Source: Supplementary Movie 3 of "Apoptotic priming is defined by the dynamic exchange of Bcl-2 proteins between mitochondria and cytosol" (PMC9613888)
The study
The authors use live imaging with photobleaching and photoactivation to measure how anti-apoptotic Bcl-2 proteins behave at mitochondria and in the cytosol of cultured cells, and how this relates to the cell's readiness to die.

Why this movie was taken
It belongs to a basic comparison of three anti-apoptotic proteins, Bcl-XL, Bcl-2 and Bcl-W; the supplement lists this one as Bcl-W. The cells are mouse embryonic fibroblasts lacking Bax and Bak, transiently expressing Bcl-W tagged with photoactivatable GFP (green, bright only after activation), with no added BH3-only protein listed. Red is H2B-mRFP, a nuclear marker of transfected cells. A region in the cytoplasm is activated with a 10 ms pulse of 405 nm laser light, and green intensity there is then measured. Single two-colour view, spinning-disc confocal, 30 frames. Frames are 5 s apart in the paper's related experiments; the interval is not stated for this movie. No clock or scale bar is visible.

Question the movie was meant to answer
After local photoactivation, how does the green Bcl-W signal behave over time, inside the activated region and in the rest of the cell?

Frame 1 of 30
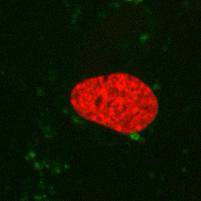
This fibroblast is living without Bax and Bak, the two proteins that normally perforate the mitochondrial outer membrane, so Bcl-W can be watched without its main pore-forming partners and without the cell being driven into mitochondrial apoptosis. In other work, anti-apoptotic Bcl-2 proteins carry a C-terminal hydrophobic tail that can anchor them in the outer membrane; some members also occupy the cytosol and exchange between the two, and how much Bcl-W does so is the question here. Switching on the PA-GFP tag in one cytoplasmic patch marks the molecules there: a membrane-held pool should stay on local mitochondria, whereas a soluble or exchanging pool should leave the patch and appear elsewhere.

The cell now looks healthy and in interphase, its H2B-mRFP chromatin filling an oval nucleus with textured, uncondensed chromatin and no fragmentation. One small notch in the nuclear margin is probably a fold of the envelope. Bcl-W is probably still almost entirely unactivated, because the cytoplasm is nearly dark and no mitochondrial network is outlined. The scattered weak puncta, including one against the nuclear edge, are probably autofluorescent lysosomes or a little spontaneously converted PA-GFP. The darkness therefore says nothing about how much Bcl-W is present or where it sits.

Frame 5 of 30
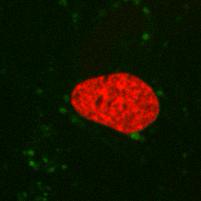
Bcl-W has not yet been visibly photoactivated: no bright patch or mitochondrial network has appeared, and the cytoplasm is as dark as before. These frames therefore work as a baseline, showing that imaging alone does not noticeably convert the PA-GFP tag, so a later rise should report the 405 nm pulse.

The weak puncta are small, separate bodies that persist and shift. One slides a short way along the nuclear margin, those in the cluster away from the nucleus rearrange, and the one pressed against the nucleus stays put. Short, independent moves like these fit lysosomes or endosomes jostling in the cytoplasm or carried along microtubules, which supports autofluorescent vesicles over Bcl-W on tubular mitochondria, though a little preconverted protein remains possible. Some puncta brighten or fade, probably by moving through the thin confocal section. The nucleus keeps its shape and chromatin texture, with no sign of the cell dying.

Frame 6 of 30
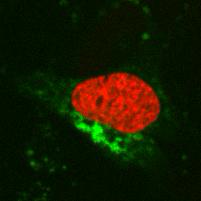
The 405 nm pulse has now switched on PA-GFP in a patch beside the nucleus, and Bcl-W there appears in two pools. Most of the signal sits on lumpy, connected strands hugging one nuclear flank, as expected for Bcl-W held on a crowded perinuclear mitochondrial cluster, though no mitochondrial marker confirms this.

A much fainter haze has appeared within this single frame interval, around the nucleus and out into the cell's extensions. The nucleus also gains signal, about a tenth of the patch's, all the way across and in its dark chromatin-poor spot, with only a shallow decline away from the patch. A soluble protein crosses a fibroblast in seconds, so this is probably diffusible Bcl-W that has already spread through cytosol and nucleus. Glare from the bright patch is a weaker explanation: in the companion Bcl-2 movie, a patch at least as bright adds almost nothing over the distant part of the nucleus. Release from mitochondria cannot yet be separated from protein that was already soluble.

The distant puncta cluster did not brighten and lies outside the haze, so it probably belongs to a neighbouring cell; this also favours autofluorescence.

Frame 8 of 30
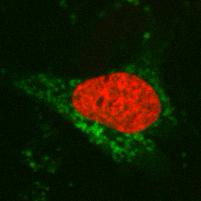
Bcl-W is leaving the activated mitochondria and accumulating on others across the cell. Over two frame intervals (about 10 s if the spacing is 5 s) the patch loses roughly 40% of its signal while staying in place, and signal rises along the cell's extension and around the far side of the nucleus. The cell's summed signal stays within a few percent, so the loss is mostly transfer. Photobleaching alone could not produce that gain, and scattered light from one brief pulse would not make distant structures keep brightening, so scatter now looks a minor contributor to it.

The faint haze has also resolved into granular, interlinked bodies resembling the activated ones, with no comparable rise in the nucleus, whose signal was already near its present level one interval after the pulse. The simplest reading is that Bcl-W dissociates from the outer membrane, diffuses through the cytosol and binds other mitochondria. Mitochondria nearer the patch are ahead, while those on the far side start lower and roughly double. Such a gradient fits soluble protein being captured on its way, but diffusion along connected membranes or mitochondrial fusion could add some. In mammary epithelial cells, bleached Bcl-XL partly recovered on mitochondria with a half-time near 20 s while a mitochondrial marker did not recover, which makes wholesale mixing of mitochondria an unlikely source (PMC3594749). Because the cell lacks Bax and Bak, this redistribution does not require either. Much of the signal still remains in the patch, so exchange is incomplete.

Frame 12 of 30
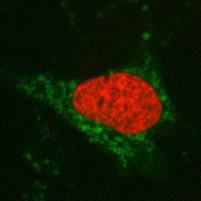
Bcl-W is moving toward an even distribution among the cell's mitochondria. Over these four intervals the activated cluster keeps losing signal from its two brightest clumps, yet it remains about one and a half times as bright as mitochondria in the extension and around the far side of the nucleus. Those remote sites hold or gain slightly, so their main rise came earlier. Slowing is expected as the excess of activated Bcl-W in the patch runs down and return traffic grows, though photobleaching probably adds a little to the late dimming and could mask some remote gain.

The remote signal now traces threads and loops, including a thin strand projecting from the cluster beside the nucleus, which strengthens the mitochondrial reading. The diffuse signal in the nucleus is about a third of that on the remote strands and has not fallen with the patch, which fits a soluble pool better than glare from it. Spread over so wide an area, the nuclear signal makes up about a quarter of all the signal in the section, so Bcl-W is concentrated on membranes but its soluble share is probably not small. A pool of that size could readily carry the exchange. The cell remains intact, its chromatin uncondensed.

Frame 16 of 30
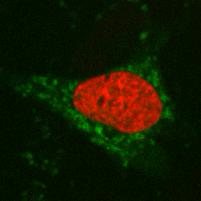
Bcl-W is settling: transfer has slowed greatly but has not finished. Mitochondria in the former patch are still about 40% brighter than those in the extension and around the far side of the nucleus. That excess shrinks only a little over these four intervals, as the patch dims slightly and the far side gains slightly. Overall brightness barely changes, so bleaching is slow. As the activated molecules mix, continuing exchange changes the picture less and less.

One compact clump beside the nucleus stays brighter still. It could hold slowly exchanging Bcl-W, but densely packed mitochondria or an overlapping autofluorescent body would look the same. A weak haze persists in the cytoplasm beyond the perinuclear strands, consistent with a soluble pool, though out-of-focus membranes could contribute.

The mitochondria themselves keep moving: loops in the extension reshape into shorter segments, without clear evidence of fission. These local movements are too small to explain the earlier cell-wide spread. The nuclear outline, with its small notch, is unchanged and the chromatin remains uncondensed.

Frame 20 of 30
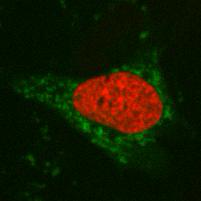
Bcl-W changes little over these four intervals: mitochondria in the extension and on the far side of the nucleus hold their brightness, and the former patch stays about a third brighter. Its remaining excess is easing too slowly to separate from frame-to-frame flicker. Continuing two-way exchange close to balance would look like this, but so would exchange that had stopped; only a second activation or bleaching would tell them apart.

The compact clump beside the nucleus lost most of its excess within one interval, then fluctuated, and is now close to a neighbouring clump. That weakens my suggestion of a slowly exchanging Bcl-W pool, and a shifting knot of mitochondria passing through the section is now more likely.

Mitochondria in the extension keep rearranging and now look like finer, more scattered granules, but movement and focus could produce this without fission. The faint cytoplasmic haze persists. The nuclear notch persists, as a real envelope fold would, and the chromatin remains uncondensed, so Bcl-W's redistribution has no visible cost to the cell.

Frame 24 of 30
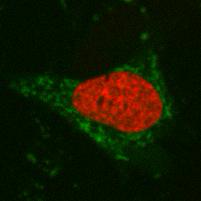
Bcl-W is close to a mixed distribution: the former patch is now only about a quarter to a third brighter than mitochondria in the extension and around the far side of the nucleus, and it loses a little more over these four intervals. The remote mitochondria hold rather than gain, so this late loss could be slow release, bleaching or mitochondria shifting within the section. Overall dimming is slight, so bleaching is probably slow here.

The clearer change is in the mitochondria carrying it. In the former patch, the clump nearer the nucleus weakens while a spot just outside it brightens within one or two intervals, and a dark gap opens between the strands and the nucleus. Such a short-range swap fits tubules bending or sliding through the section better than a lasting local store of Bcl-W, supporting the moving-knot reading, although the other clump persists. At the cluster's outer tip, a rounded body now appears as a thin strand. On the far side of the nucleus a straight strand comes into view, pointing away from it, and granules in the extension regroup into a small loop. None of these shows clear fission or fusion.

The faint haze remains, the nuclear notch stays in place, and the chromatin is still uncondensed.

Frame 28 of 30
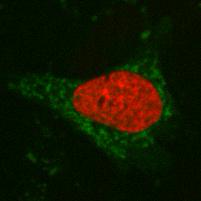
Bcl-W has now lost nearly all trace of its activation site: mitochondria in the former patch carry only slightly more signal than those in the extension, and about as much as those around the far side of the nucleus. The remaining bright clump is still there one interval in, then breaks up over the next two or three into an even field of fine granules, with no matching rise elsewhere. Together with its earlier wandering, this fits a knot of mitochondria loosening or leaving the section better than a slowly exchanging Bcl-W pool, although slow release with bleaching cannot be excluded.

On the far side of the nucleus, a rod-like mitochondrion pointing away from it thins and is replaced by scattered granules. This could be fission, but the whole cell looks a little dimmer and softer in this frame, so tilting or a focus shift is as likely.

The faint haze persists, the nuclear notch keeps its place and the chromatin stays uncondensed.

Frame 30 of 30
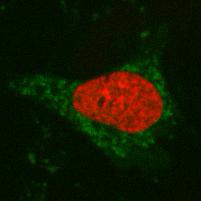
Bcl-W ends the movie almost evenly shared among the cell's mitochondria, with no net transfer over these last two intervals. Mitochondria in the former patch brighten slightly along the nuclear flank and then soften again, which is no more than the flicker seen earlier, so the activation site has not regained a lasting excess. The granules in the extension regroup once more, without clear fission or fusion. The nuclear outline is steady and the chromatin stays uncondensed.

Taken together, the former patch has lost about 70% of its signal while the cell as a whole lost only about 15%, and distant mitochondria gained, so most activated Bcl-W was not locked in place. It probably left the outer membrane, crossed the cytosol and rebound elsewhere, without needing Bax or Bak. Diffuse signal in the nucleus stayed almost level throughout, as expected if a soluble pool spread at once and then persisted. Such mobility could let BH3-only proteins shift Bcl-W's balance between membrane and cytosol, but this movie does not test that, and the late levelling alone cannot prove that exchange continues.

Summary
Bcl-W, an anti-apoptotic protein, concentrates on structures that look like mitochondria in this Bax/Bak-deficient fibroblast, yet most of the activated protein does not stay put. Times assume 5 s frames, which is not confirmed here. Before the pulse (frames 1–5), unactivated Bcl-W is invisible. By frame 6 the pulse has lit a mitochondrial cluster along one nuclear flank, and a faint haze already extends through the cell and nucleus. By frame 8, about 10 s later, the cluster has lost roughly 40% of its signal while mitochondria in the extension and on the far side of the nucleus gain. Transfer then slows: the former patch is about 1.5 times as bright as remote mitochondria at frames 12–16 (30–50 s after frame 6), about 1.3 times at frame 20 and nearly equal by frames 28–30 (110–120 s). A brighter clump fluctuates and disappears by frame 28. Bcl-W probably leaves the outer membrane, crosses the cytosol and rebinds elsewhere, a cycle that needs neither Bax nor Bak. Mitochondria keep shifting, and the chromatin stays uncondensed, with no visible sign of death.

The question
Bcl-W signal falls quickly in the activated region, to half within about three or four intervals, then slowly toward the level of the surrounding network. Elsewhere it rises on distant mitochondria and levels off. Frames 6, 8, 12 and 16 show the fast phase, and frames 16–30 the slow approach to evenness. The movie answers the descriptive question clearly for this one cell, because loss in the patch coincides with gain far away and the cell's summed signal barely changes over the first few intervals, which bleaching cannot produce. It answers the mechanism only partly: without a mitochondrial marker, the compartment is inferred from shape, and membrane continuity or fusion could contribute. It gives no calibrated rate and cannot prove exchange late in the movie. The companion movies, one cell each, suggest an order: the Bcl-XL patch needs about twelve or thirteen intervals to halve, and the Bcl-2 patch keeps about 60% of its signal to the end. Equal frame spacing is assumed.

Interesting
Diffuse signal spreads before distant mitochondria fill: the nucleus is near its final level at frame 6, while mitochondria on its far side keep gaining to about frame 17, and those nearer the patch fill first. Soluble movement is therefore probably fast, and release, rebinding or capture on the way may limit delivery. I am moderately confident; faster imaging and fitting gain against distance from the patch would test it, alongside a tail-deleted Bcl-W and a fixed outer-membrane protein as controls.

A weak haze remains in cytoplasm beyond the strands, including frames 16 and 30. A soluble pool could carry the traffic, but out-of-focus membranes could look similar, so confidence is moderate. Repeatedly bleaching a mitochondria-free area, or fluorescence correlation spectroscopy there, would show whether freely diffusing Bcl-W exists.

The nucleus gains PA-GFP signal with the pulse, also in its chromatin-poor spot, and holds it while the patch falls to about a third. The companion Bcl-2 cell, with a patch at least as bright, shows almost none in the distant part of its nucleus. Glare from the patch therefore explains little, and some Bcl-W probably enters the nucleus; confidence is moderate, because these are single cells and signal from above or below could add. Optical sections through the nucleus, compared with free PA-GFP and an export inhibitor, would test it.

